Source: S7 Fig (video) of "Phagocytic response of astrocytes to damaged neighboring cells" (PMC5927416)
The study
The authors use a short-pulsed laser focused through a microscope objective to damage or kill single chosen cells in culture, either astrocytes or neurons, and film neighbouring astrocytes that were not irradiated. They work with primary mouse cortical cells and with an astrocyte cell line.

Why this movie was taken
It belongs to the experiments in which the target is a neuron rather than another astrocyte. The cells are a mixed primary culture of neurons and astrocytes from the cortex of embryonic day 12.5 CD1 mice. In these experiments the laser was aimed at the nucleus, in the cell body of the neuron. This is a single phase-contrast view through a 63x oil objective, with no fluorescent marker shown. The clock reads hours:minutes:seconds and runs from 00:00:00 to 01:27:20, with distinct images about 20 s apart judging by the clock. Scale bar 10 µm. The frames shown do not label the cells or mark the laser site, and the exact moment of irradiation on the clock is not stated.

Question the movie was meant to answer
What, if anything, does a nearby astrocyte do after the cell body of a single neuron is hit by the laser?

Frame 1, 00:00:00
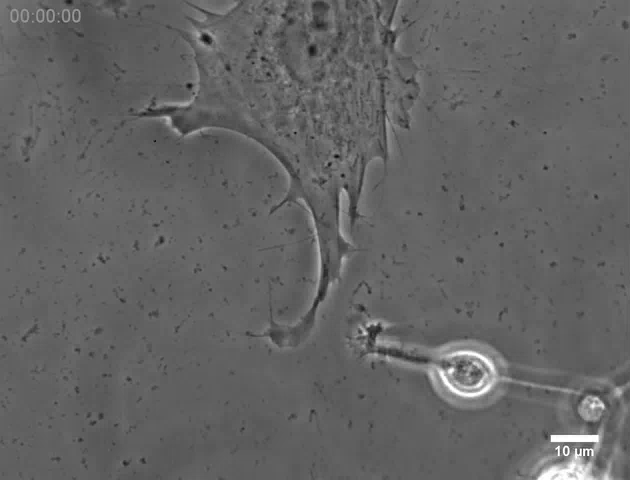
Two kinds of cell share this dish without touching. The broad, thin cell is almost certainly the astrocyte: it lies flat on the substrate, with a granular cytoplasm around its nucleus and straight fibres, probably actin bundles, along one side. Its smoothly concave edges suggest a contractile cortex pulled taut between adhesion sites, and one long tapering process ends in a small foot. The small, refractile cell is probably the neuron. Its soma, a little over 10 µm across, stands tall enough to give a strong phase halo. A thick neurite ends in a spiky growth cone facing the astrocyte, while a thin neurite runs the other way toward a small round body and a cell cluster.

Astrocytes normally support neurons, clearing transmitter and ions and sensing signals such as ATP. In other work, they extend processes toward injury and can engulf debris. The experiment asks whether damage to one neuronal soma makes this unirradiated astrocyte redirect its process.

For now the neuron appears intact, with a bright, sharply bounded soma and attached neurites, so the frame shows no obvious laser damage. The astrocyte process already ends roughly 10 µm from the growth cone, so that proximity cannot be counted as a response; later extension or turning could be.

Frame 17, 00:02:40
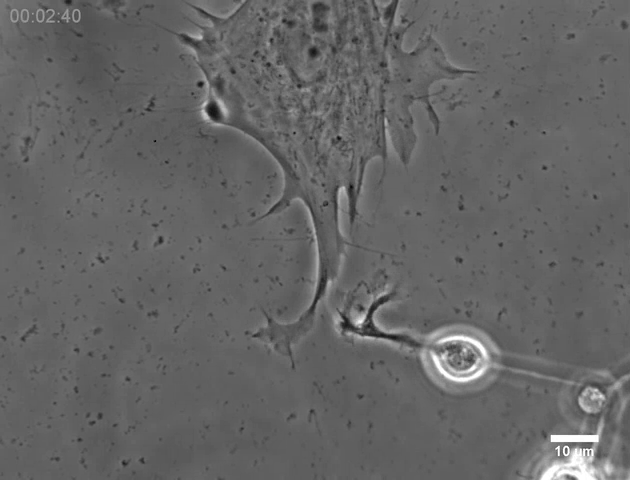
The neuron is exploring and pulling, so it is clearly alive. Its growth cone fans out and then resolves into two arms, one toward the astrocyte process and one curving away. This narrows the gap to a few micrometres, mainly through the neuron's advance. Actin polymerisation probably drives the spreading arms, while myosin tension along the neurite could explain why the soma shifts about 3 µm toward the growth cone. The small round body behind it also shifts slightly, as if mechanically linked.

The astrocyte is remodelling too, but not toward the neuron as a whole. Its side projection lets go and recoils roughly 15 µm, mostly within the first 80 s, gathering into a dense knob, while a ruffled lamella spreads from the opposite flank. Loss of adhesion under cortical tension is the likely cause of the recoil. The process foot becomes spikier and the shaft extends a fine filopodium, yet the process does not turn. With no visible neuronal damage, this could be baseline motility.

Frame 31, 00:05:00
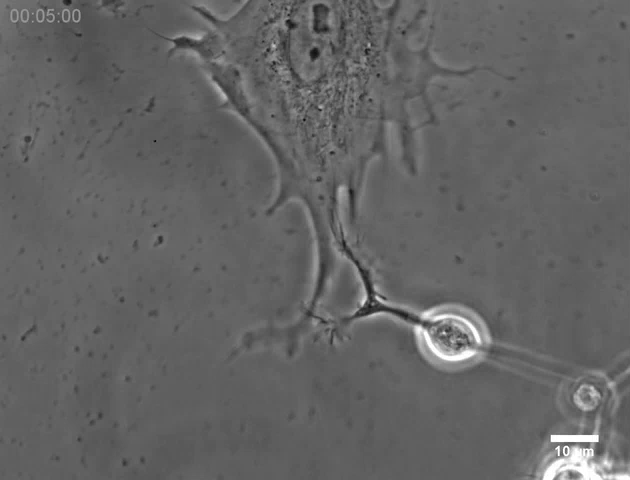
The neuron now appears to touch the astrocyte, and it has done most of the reaching. One growth-cone arm fans into filopodia, bends toward the astrocyte shaft around 00:04:00, and by 00:05:00 is a straight strand about 15 µm long running along it. The shaft's fine filopodium lay in that path, so it may have served as a guide or first handhold. The second arm withdraws slightly, then sends a fan of filopodia to the process foot.

The soma shifts another 4–5 µm toward the astrocyte while the small round body behind moves only about 1 µm. The straightening arm suggests that adhesion lets actomyosin pull on the astrocyte, as in a young migrating neuron, although traction on the substrate could also contribute.

The astrocyte spreads its dense knob back into a flatter edge but does not turn its process; the foot's fading is mostly a focus shift. The soma remains bright and intact, so nothing here shows a response to injury.

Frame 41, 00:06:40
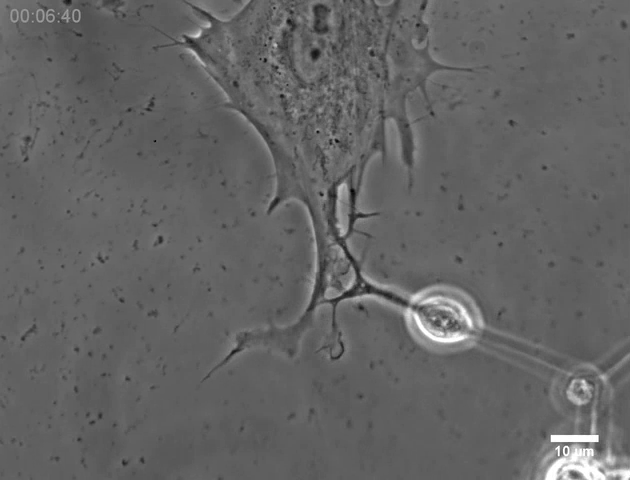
The neuron is strengthening its hold on the astrocyte and drawing its own body in behind it. The upper arm loses its bend between about 00:05:20 and 00:05:40, and the soma's clearest step, about 1 µm in 10 s, follows at 00:05:50–00:06:00. By 00:06:40 the soma and branch point have both advanced about 4 µm while the neurite between them stays about the same length. The soma now travels at nearly 3 µm per minute, about twice its speed before contact. The small round body behind follows by less. A taut, anchored arm pulling by actomyosin fits this well.

The lower arm now meets the astrocyte shaft, where its filopodia curl back, and thin ruffling membrane, probably the neuron's, fills the space between the arms. It also sprouts a side branch whose fan-shaped tip collapses into a loop within tens of seconds, typical of actin-driven sampling that finds poor grip. New spikes above could belong to either cell.

The astrocyte's foot extends several micrometres away from the neuron, so contact has not redirected it. The soma still looks intact, with no sign of laser damage.

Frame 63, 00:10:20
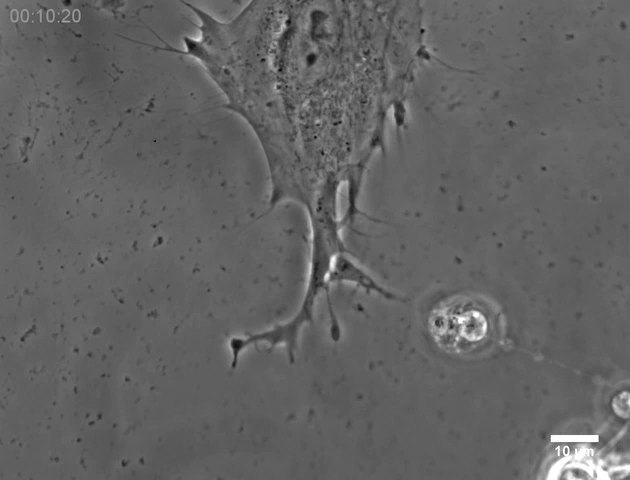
The neuron has been mortally injured, almost certainly by the laser between 00:06:40 and 00:06:50. Within that single 10 s step its soma loses the strong halo and becomes a low-contrast sphere around a bright round body, probably the nucleus. The bright body then shrinks from about 8.5 to 6 µm by 00:10:20, as a condensing nucleus would, while dark inclusions spread through the cytoplasm. This abrupt collapse suggests membrane failure and calcium overload rather than slow apoptosis; refocusing may explain some of the contrast loss, but not the severed neurites.

The neurite to the astrocyte has broken. The soma recoils 4–5 µm and the round body behind it about 9 µm, supporting the earlier reading that the chain was under tension. Between them only a thin, beaded strand remains. The forked neurite end probably stays stuck to the astrocyte as a tapered stump, its side branch rounded into a bulb.

The astrocyte pulls in its foot tip between about 00:07:50 and 00:08:30, leaving a dense knob. Over the same few minutes the flank on the neuron's side, which had been spreading, collapses: a finger of its lamella draws back by roughly 10 µm. It sends nothing clearly toward the dying soma, and its earlier motility makes these retractions ambiguous as a response.

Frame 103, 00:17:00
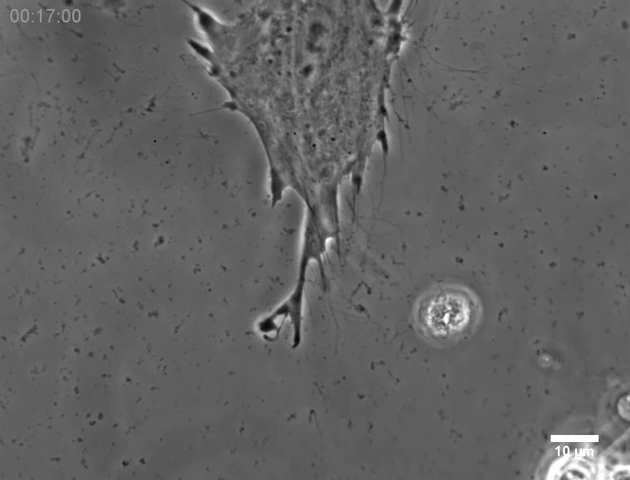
The neuron's remnants are now degenerating, and the neurite end left on the astrocyte has itself died. It stays dark and tapered until 00:12:30, but by 00:13:40 it is a faint ghost in the same place; its bulb-tipped branch pales a few minutes later. Fading without shortening suggests membrane rupture and loss of cytoplasm, rather than withdrawal or engulfment. Focus alone cannot explain it, since the adjoining astrocyte shaft stays crisp.

The soma loses its distinct nuclear outline and becomes a rounded, coarsely granular body. It moves about 3–4 µm toward the astrocyte, early on, as the beaded strand behind detaches; released tension or residual pull from the stump could explain this.

The astrocyte is contracting on several sides. Its foot draws in by roughly 7 µm to form two thick stubs, the process narrows, and the flanks pull back to dark adhesion points trailing fine, probably retraction, fibres. Myosin-driven contraction is likely. Signals from the dying neuron could drive it, but earlier spontaneous retractions leave that open, and no broad process advances toward the corpse.

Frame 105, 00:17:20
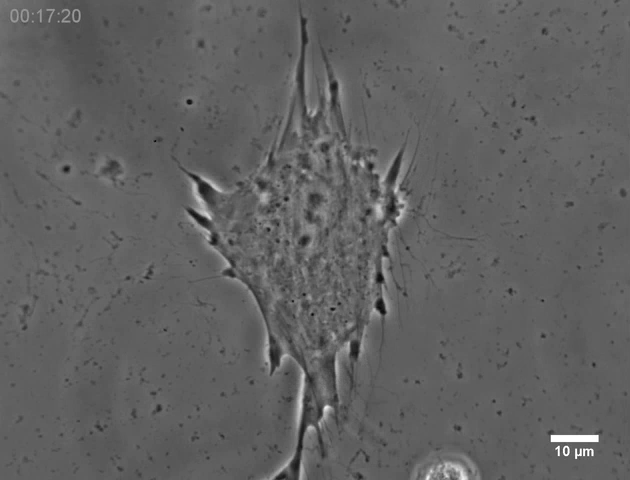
The astrocyte did not visibly change in these 20 s. The stage moved about 35 µm, carrying cell, debris and corpse together, so the apparent displacement is not migration. The dying soma keeps its distance from the astrocyte.

The new view shows that the retracted shape is not confined to the side facing the neuron. At the far end the cell narrows into two long, tapering processes with a concave edge between them, and both flanks are scalloped between dark, pointed attachments. Fine fibres reach up to roughly 15 µm beyond the margin on the neuron's side, probably retraction fibres marking where membrane was once spread. This fits actomyosin tension across the whole cell, held by a few surviving adhesions, better than a purely local withdrawal from the corpse.

The far end's earlier shape was not seen, however, so its tapering may predate the injury. A whole-cell reaction to diffusible signals and ordinary contractility both remain possible.

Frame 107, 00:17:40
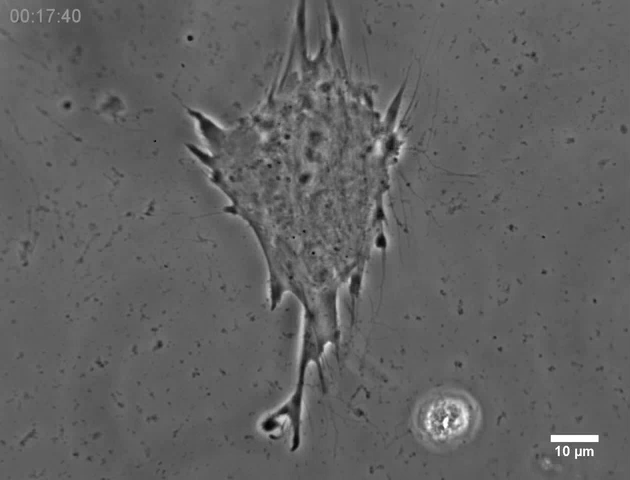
The astrocyte and the dying neuron hold their state over these 20 s. Another stage move, about 14 µm, shifts everything together and brings the process foot and corpse back into view. The foot still ends as two short, thick stubs, one hooked back into a dark knob, and the flanks stay pinned at the same dark attachments. Any contraction is too slow to see in 20 s, so its remaining adhesions are probably close to balancing the cortical tension.

The neuron's soma is a rounded, coarsely granular corpse, a little over 20 µm from the nearest part of the astrocyte's process. Between them lie only faint, beaded strands, probably neurite remnants mixed with astrocyte retraction fibres, with no intact neurite connecting the two. Any continuing influence would more likely come from diffusible signals than from mechanical pull. Ten minutes after the injury, the astrocyte shows no process or lamella advancing toward the corpse and no sign of engulfing it.

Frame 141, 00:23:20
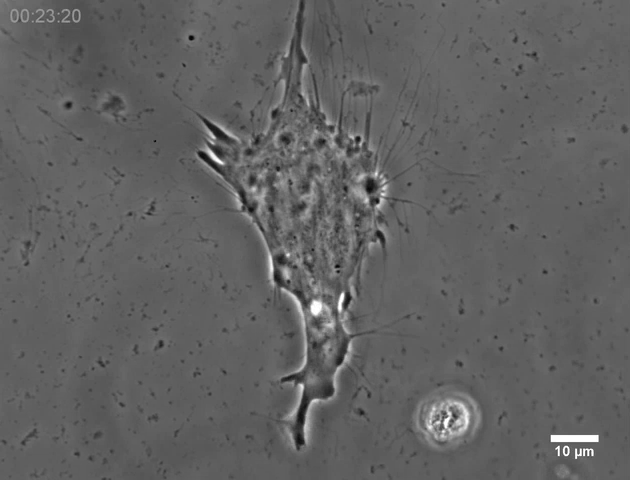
The astrocyte is now polarising: it builds out on the neuron's side while it withdraws at the far end. From about 00:18:40 a thin lamella fills the notch at the base of its process and runs down the corpse-facing side of the old shaft, advancing roughly 8 µm by 00:19:30, then slowing. By 00:22:20 it has merged with the shaft, turning a narrow strand into a process up to about 8 µm wide, with ruffles or folds at its base. Actin polymerisation probably drives the sheet, while rear contraction may push cytoplasm into it.

At the same time, one of the two far processes and an upper flank projection withdraw, leaving fans of fine retraction fibres; the foot's hooked stub shrinks to a small spike.

The lamella follows the existing shaft rather than turning to the corpse, which remains about 20 µm away and little changed. This is the first broad advance since the injury. Signals from the corpse could bias it, but refilling an established process is equally plausible.

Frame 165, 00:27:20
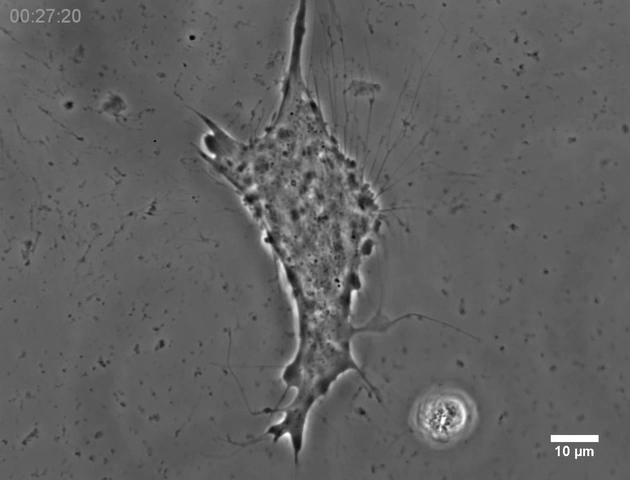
The astrocyte keeps moving cytoplasm into the process on the neuron's side and now sends out fine feelers from it. The shaft widens from about 7 to 11 µm near its end, the folds at its base flatten, and the upper body narrows, leaving condensed knobs and retraction fibres. Rear contraction feeding a growing front still fits.

One thin strand on the corpse-facing flank goes from roughly 14 to 27 µm long, mostly by 00:26:00, then gains a small membrane web at its base. This suggests an actin-filled protrusion rather than a passive retraction fibre, though focus may exaggerate its lengthening. It arcs past the corpse. From about 00:25:20 a shaft corner also draws out a spike pointing roughly at the corpse, ending about 7 µm short, perhaps along an old fibre or neurite remnant.

The foot re-extends and branches, however, and sends fine fibres away from the corpse, while membrane fills the notch between two far-side projections. Protrusion has revived broadly, so attraction to the corpse remains unproven.

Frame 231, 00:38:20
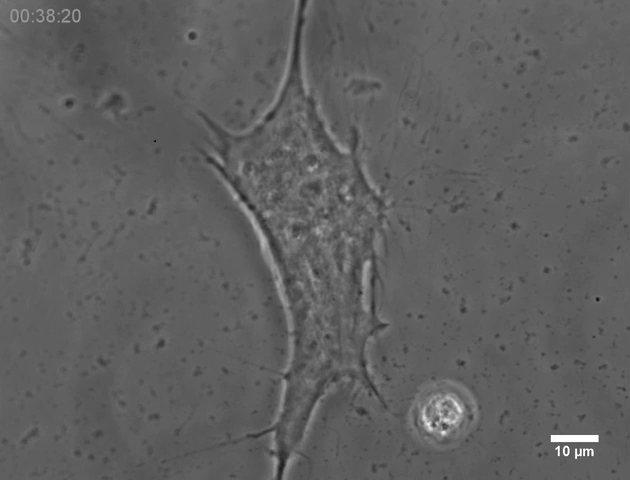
The astrocyte has switched from contraction to spreading over its whole outline. By 00:29:10 the condensed knobs have merged back into thin cytoplasm, before the later defocus could mimic flattening. The upper body then broadens too, so the earlier idea of rear contraction feeding the front no longer fits well; relaxed cortical tension with renewed actin assembly and adhesion is more likely. The process widens from about 11 to 15 µm, while its foot extends out of view, past the corpse rather than toward it.

The corpse-facing flank makes its first apparent, but brief, contact. By about 00:27:50 a fine thread from the corner spike crosses the remaining gap to the corpse's border. Its tip then turns along that border and grows on roughly 10 µm in two minutes, as a living filopodium would. By 00:32:20 it is kinked and by about 00:33:30 it has parted: the spike's tip curls back, and a short length stays on the corpse's side. The long feeler above also curls toward the corpse, but only a short spike remains at 00:36:30.

Along the same flank a strand thickens into a bridge across a narrow gap. The corpse is largely unchanged, with no visible engulfment: an early touch is likely, attraction remains unproven.

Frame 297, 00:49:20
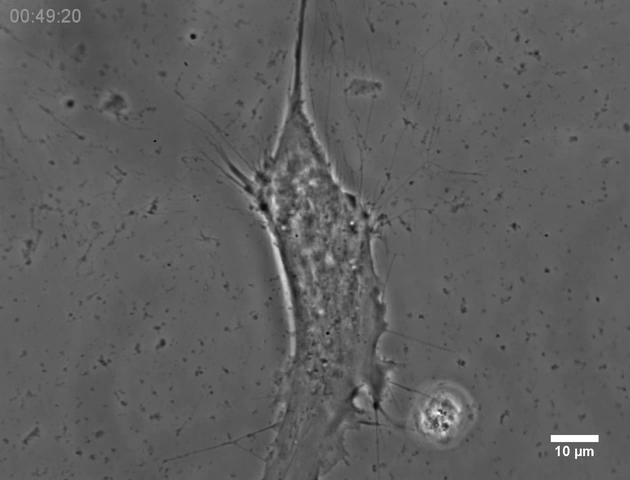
The astrocyte has polarised again and now renews contact with the corpse, this time lastingly. Faint links from the corpse-facing corner flicker across the gap first; by about 00:44:20 one strand darkens into a firm line running into the corpse's border, and at least two do so by 00:49:20. They are probably filopodia, perhaps following old neurite remnants, although the corpse's phase halo hides exactly where they end. Another strand runs past the corpse, so the probing is not exclusive.

Membrane closes the slot behind the flank bridge by 00:44:50. The narrow process then spreads, fastest after 00:47:30, into a thin, ragged lamella roughly 17–19 µm wide, which suggests branched actin assembly. Meanwhile the upper body narrows from about 29 to 22 µm, leaving dark knobs and retraction fibres. Rear contraction feeding front growth, which I discounted last time, therefore becomes plausible again.

The lamella mostly continues past the corpse, which stays put and is not engulfed. A second, more durable reach from the same corner is the strongest sign yet of contact-seeking, but one cell cannot prove attraction.

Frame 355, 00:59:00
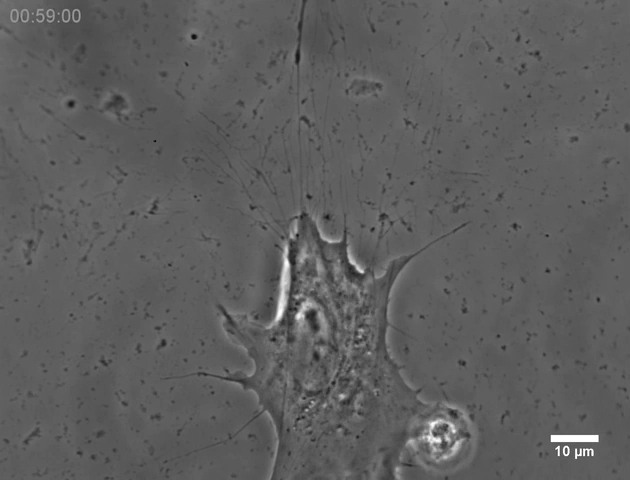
The astrocyte now makes broad contact with the corpse and is moving its body that way. By 00:51:00 the fine strands have become two thick arms reaching the corpse. They merge by about 00:54:10 into a web that widens into a lamella, as expected when branched actin fills in between filopodia. From about 00:53:40 a thin spike emerges from the corpse's far edge, in line with a strand crossing it, and reaches about 7 µm by 00:56:50 before vanishing. This is the first hint that astrocyte protrusions pass over or under the corpse.

The corpse then moves for the first time in a while: about 3 µm outward by 00:57:20, then 4–5 µm along the astrocyte's process, and from about 00:58:20 back toward the cell. Debris on the substrate stays fixed, so the astrocyte is probably pushing and pulling an adherent load.

The rear gives way between 00:54:10 and 00:55:50, withdrawing about 15 µm and leaving a beaded tail and retraction fibres. The nucleus follows by roughly 10 µm. Adhesion release under myosin tension fits this, making it migration rather than just process extension.

Membrane borders the corpse on two sides, but engulfment is not shown. Spikes and webs also grow on other flanks, so the response is biased rather than exclusive.

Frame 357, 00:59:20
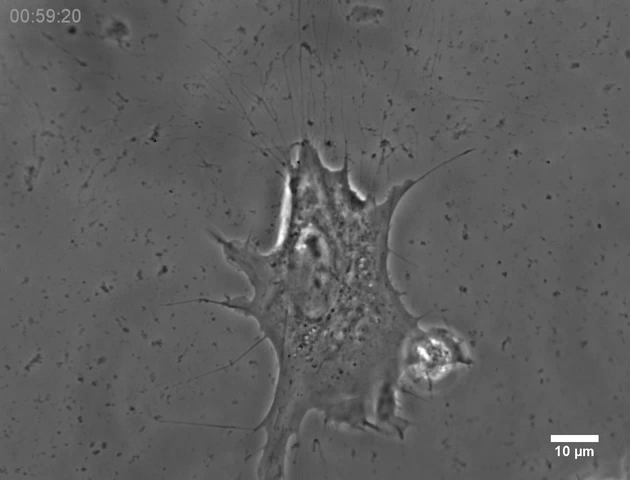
The astrocyte is still hauling the corpse in. Measured against debris fixed to the substrate, the corpse's bright granular mass moves about 2 µm toward the cell in 20 s, even after allowing for a stage move of roughly 15 µm. A dark pointed tip on the corpse's outer side does the opposite, creeping 1–2 µm outward, so it is not simply carried by the mass. Actomyosin pulling through adhesions to the corpse fits the inward movement.

The outer tip could be the corpse's own attachment, exposed as the mass slides away, or astrocyte membrane that has passed beneath it. Its outward creep and a concave edge sweeping back toward the astrocyte favour the second, which would be an early step toward enclosing it. Phase contrast cannot show whether membrane covers the top, so engulfment remains unproven.

The new view shows a broad lamella beside the corpse, ending in a folded, spiky margin, while a separate narrow process continues past it. The nucleus and rear stay put, so this brief pull is local rather than a whole-body step.

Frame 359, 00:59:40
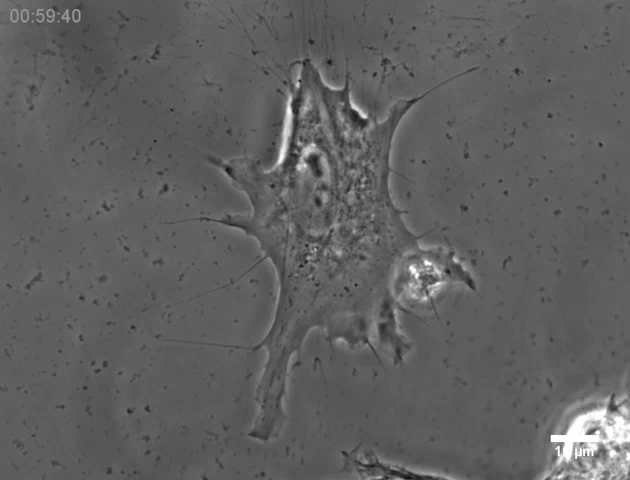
The astrocyte keeps drawing the corpse in while its contact zone reshapes around it. After correcting for another stage move of about 17 µm, the granular mass travels a further 2 µm or so toward the cell in 20 s, similar to the previous step, while the nucleus stays put. The pull is therefore sustained but still local, which fits actomyosin traction through corpse adhesions.

The outer tip does not follow the mass. It inches 1–2 µm along the substrate and widens into a dark, flattened wedge, and a spike emerging from the mass's lower side lengthens by about 2 µm. Growth of both suggests living, actin-filled astrocyte membrane passing beneath or around the corpse, rather than a dead attachment, although passive stretching could expose some of the wedge. Phase contrast still cannot show closure over the top.

The newly visible process past the corpse ends in a blunt foot, and the tall, bright cell or cluster beyond remains separate.

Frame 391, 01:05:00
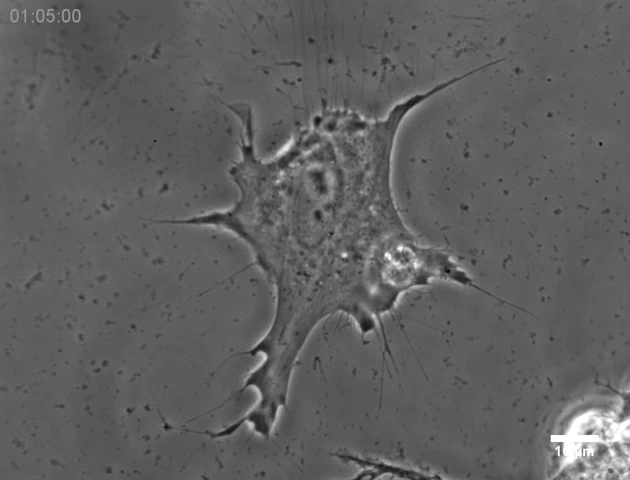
The astrocyte has gone from hauling the corpse to surrounding it. The granular mass moves about 4 µm inward by 01:01:30, mostly in the first 20–30 s, then nearly stalls, so the pull was a burst. From about 01:04:10 the folded lamella beside it, whose outer parts have contracted and left retraction fibres, joins the corpse's border. By 01:05:00 continuous membrane fills the notch, placing the corpse within the cell's outline, and its halo weakens. This fits actin-driven wrapping, perhaps an early phagocytic cup, but the corpse could still lie on top of or beneath a thin sheet.

The dark wedge beyond the corpse merges with this margin and sends out a spike roughly 17 µm long, supporting living astrocyte membrane.

The rear meanwhile withdraws about 10 µm in all, gathering into dark folds, and the nucleus follows by about 3 µm, so whole-cell movement has resumed, probably by myosin contraction. The foot also branches away from the corpse, so protrusion still isn't exclusive to it.

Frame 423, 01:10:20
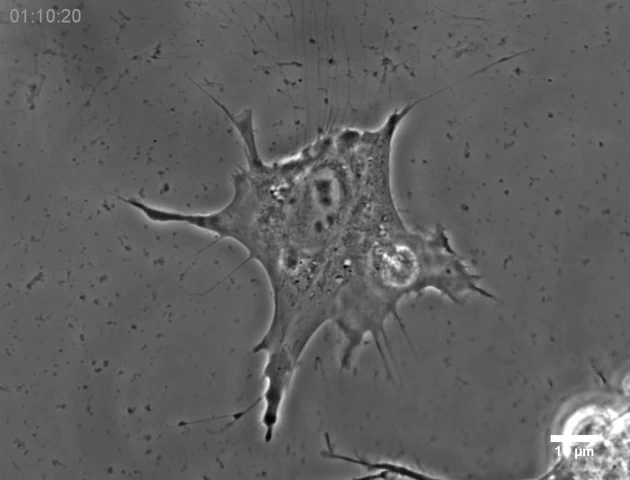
The astrocyte now appears to be drinking from its upper surface while it spreads past the corpse. A ring about 12 µm across is visible between nucleus and process by 01:06:50, shrinks to 6–9 µm by 01:07:40, then closes to a small dark pit as fresh bright and dark vesicles appear around it. This closely fits a circular dorsal ruffle, an actin ring which in other cells closes to take in fluid by macropinocytosis. It closes roughly 15 µm from the corpse, so it is not the phagocytic cup; corpse signals could have triggered it, but that is a guess.

The corpse barely moves, but lamella advances up to about 8 µm beside it and also beyond it, where the long spike is replaced by short ones. The corpse is now well inside the outline, though cover over its top remains unproven.

The competing foot narrows to a dark rod and loses side branches, and the rear draws in 4–5 µm, strengthening the bias toward the corpse. One process opposite still lengthens and thickens.

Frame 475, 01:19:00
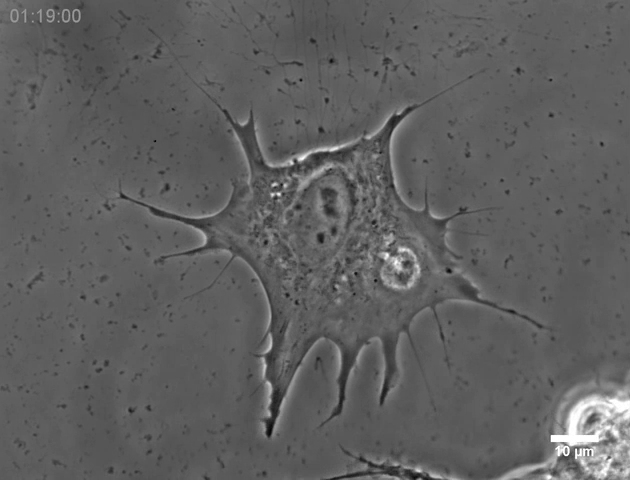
The astrocyte now has the corpse well inside its outline and has shifted from gathering it in to spreading around and beyond it. The notch beside the corpse fills by roughly 6–7 µm, so continuous cytoplasm surrounds the granular body, which barely moves or shrinks. Internalisation is increasingly plausible, but a corpse lying on top could look similar, and digestion is not visible.

Beyond it, the ragged lamella gathers into a dark finger by 01:11:50, then draws out into a thin process with a knobbed tip by 01:13:10. It gains about 11 µm and stalls, while membrane spreads into its base, as if actin-driven growth gives way to consolidation around a persistent attachment.

The rear's dark folds flatten by 01:14:40 into a smooth, taut arc, and the nucleus advances about 2 µm, which suggests the retracted membrane has been redistributed under tension. The foot loses its side branch, but other spikes become tapered processes, including one opposite the corpse. Spreading therefore outlasts contact and is not solely corpse-directed.

